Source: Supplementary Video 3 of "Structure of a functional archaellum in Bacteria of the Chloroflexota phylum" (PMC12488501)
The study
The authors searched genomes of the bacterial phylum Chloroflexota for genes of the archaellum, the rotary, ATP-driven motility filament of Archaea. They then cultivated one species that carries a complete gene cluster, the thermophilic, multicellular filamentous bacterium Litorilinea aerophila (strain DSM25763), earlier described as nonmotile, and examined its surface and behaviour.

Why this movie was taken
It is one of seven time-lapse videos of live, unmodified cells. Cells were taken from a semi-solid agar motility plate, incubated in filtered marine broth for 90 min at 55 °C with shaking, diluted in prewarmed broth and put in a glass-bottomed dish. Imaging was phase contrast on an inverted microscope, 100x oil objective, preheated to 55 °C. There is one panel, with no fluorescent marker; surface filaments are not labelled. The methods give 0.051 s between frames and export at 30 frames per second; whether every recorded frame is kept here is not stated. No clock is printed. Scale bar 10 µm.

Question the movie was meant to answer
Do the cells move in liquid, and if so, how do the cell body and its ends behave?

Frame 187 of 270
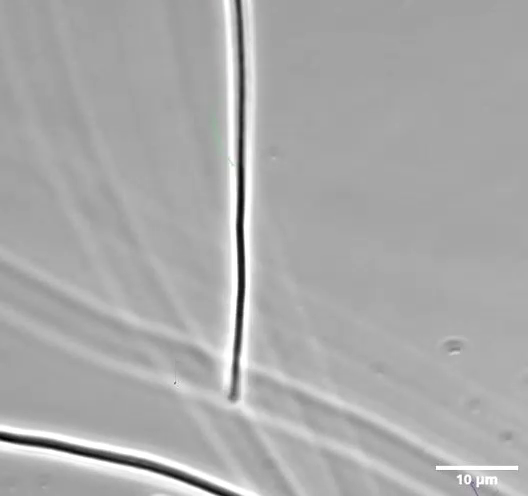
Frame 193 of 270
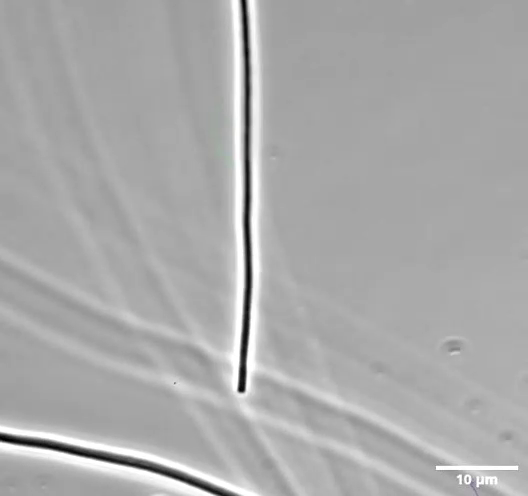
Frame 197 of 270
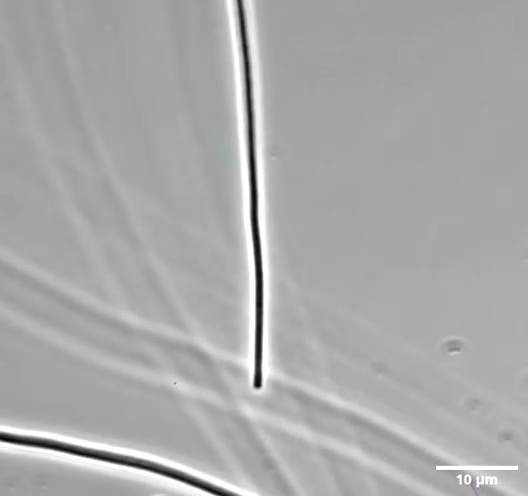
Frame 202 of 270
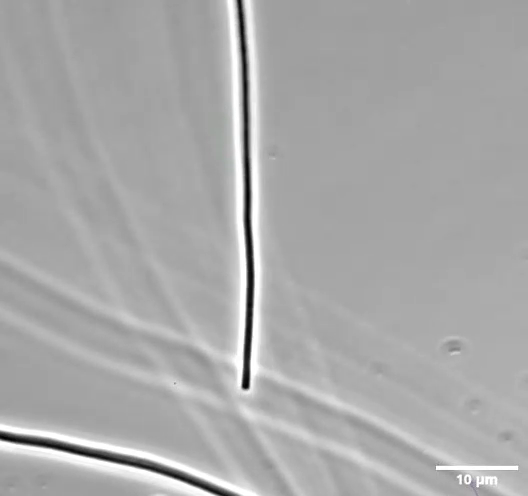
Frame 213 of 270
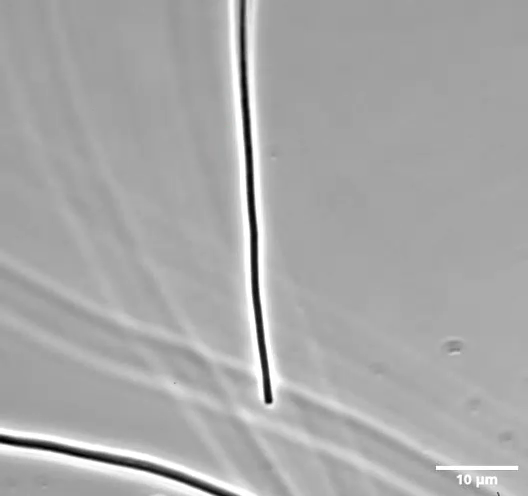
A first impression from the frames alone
Thrust and turning stop together, the chain slips back, then both resume in the original direction. Seen in frames: after several turns at about 7–9 µm/s, the tip stops and retreats by roughly 1.6 µm. The bends keep the same sense for about 20 frames, and then advance and bend-flipping resume together. At this scale there is no coasting, so a backward shift needs stored elastic energy, a brief reverse force or a depth change. Defocused neighbours show no matching backward jump, so a current is a poor explanation. Inference: a rotary drive paused or briefly switched, or one end was held by a tether. No lasting reversal follows.

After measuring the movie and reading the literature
Swimming filament stops moving and turning, then resumes
One long bacterial filament that corkscrews through liquid stopped moving and turning together for about one second, slid back about one micrometre with little unscrewing, and then went on in the same direction; whether it was snagged on other filaments or its motor paused cannot be settled from this movie.

What cannot be tested comes first: archaella are not visible, depth is not measured, and at the first halt the trailing end lies outside the image. The cause of the stop is therefore inferred. The count is one filament, with one complete stop and restart.

That filament of Litorilinea aerophila, about 51 µm long, swims down the image while its fixed, gently bent body turns like a corkscrew. Its tip ran at about 7-8 µm/s, fell to zero or below in frames 187-208, and returned to about 7 µm/s (assuming 0.051 s per frame). Bend shape gives the turning angle: 0.093 turn per frame before, almost none for about 20 frames, then 0.10 turn per frame in the same sense. The first reader's observation is confirmed.

The backward slip is real but smaller than reported, about 1.0-1.1 µm. Texture in two separate body windows moves back equally, so a tilt alone is unlikely. Debris stayed still. Blurred neighbours dipped by at most 0.2 µm around this time, far too little to match.

The slip came with little unscrewing. One free turn advances the body 3-4 µm, so reverse drive would have shown a quarter to a third of a turn; the first step showed none, the whole slip about a tenth. A passive set-back fits better than the "briefly switched" motor the reader allowed.

The reader's other options, a pause or a tether, remain. I lean towards contact, at about even odds. From about frame 243 advance and turning freeze again, with the leading end at the in-focus filament by the lower edge. So 2 of 2 joint halts sit at crossings, which meets the reader's own refutation condition within this movie only.

Several measurements go against contact. The filaments at the first crossing are far out of focus and show no kink at the halt. They slowed and restarted about seven frames before the swimmer, and their frame-by-frame motion hardly correlates with it. In Video 2 a filament crossed blurred filaments without ceasing to rotate, rotated through stalls in its forward motion, and had one 3-4 frame freeze with no crossing visible in the frames viewed around it. Joint stopping was thus found in 0 of 1 other movie with measurable rotation.

The paper reports body rotation in this video and occasional switching, but I found no such stop in its text, Fig. 4 or the supplement search. Interrupted archaellum rotation is known from Halobacterium. This is a single, well-measured event with an open cause.

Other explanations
1. Motor pause without contact, about 30%. For: turning and thrust stop and resume together in the same sense; saw-tooth, stepped rotation of archaella is described in Halobacterium; a very short freeze in Video 2 without visible crossing. Against: a pause alone does not push the cell back 1 µm; 2 of 2 halts sit at crossings.
2. Fluid flow or common drift setting the filament back, with or without a pause, about 8%. For: neighbours drift forward before and nearly stop during the halt, with a dip of at most 0.2 µm; flow may differ with depth. Against: no matching 1 µm neighbour setback; flow alone would not freeze rotation.
3. Brief motor reversal, about 5%. For: about 0.1 turn backwards by frame 200. Against: none in the first slip.
4. Tilt or depth change only, about 4%. For: brightness change near 187. Against: equal shift of both usable windows and 20 frames of frozen bends.
5. Splice, repeated frames or stage jump, about 1%: debris steady, frame differences do not drop to zero in the halt.
Remaining about 2%: other. A trailing-end tether cannot be tested; that end was about 4 µm above the image (inferred from length).

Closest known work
Nearest opened paper: PMC12488501 (source; passages read) reports body rotation in this video and occasional switching. Left as new: one joint stop of thrust and turning with a passive slip and restart in the same sense.
PMC6534597 (opened, passages): Halobacterium archaella rotate smoothly or in a saw-tooth with unitary steps; beads larger than 1 µm did not rotate smoothly, perhaps through collisions with glass. Same: interrupted rotation, contact as a possible cause. Differs: marker beads and tethered cells of an archaeon, no whole-body slip.
PMC7478972 (opened, passages): haloarchaea swim in runs with infrequent reversals; pauses listed among bacterial reorientations. Differs: reversals.
PMC4307647 (opened, passages): review of direction switching in Halobacterium and Sulfolobus. Differs: switching, not same-sense restart.
PMC13319060 and PMC13747009 (abstract openings only, not opened): L. aerophila envelope as archaellum anchor; chemosensory genes with archaellum loci. Whether the first describes stops was not checked.

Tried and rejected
Tip-only tracking of the slip: replaced by body texture; the window nearest the tip was dropped for poor matches. Reverse drive: disfavoured by phase. Stage drift: rejected. Backward current of matching size: not seen, though a small neighbour dip and earlier forward drift were. Swimmer-neighbour coupling frame by frame: correlation 0.30-0.53 in 170-186, -0.20 to 0.36 in the halt, too weak and too few frames. Column x=450 ignored because it locked on the scale bar. First Video 2 phase trace had missing frames and was replaced (then 36). Main-movie tip values at frames 113-118 and 248-253 are segmentation failures.

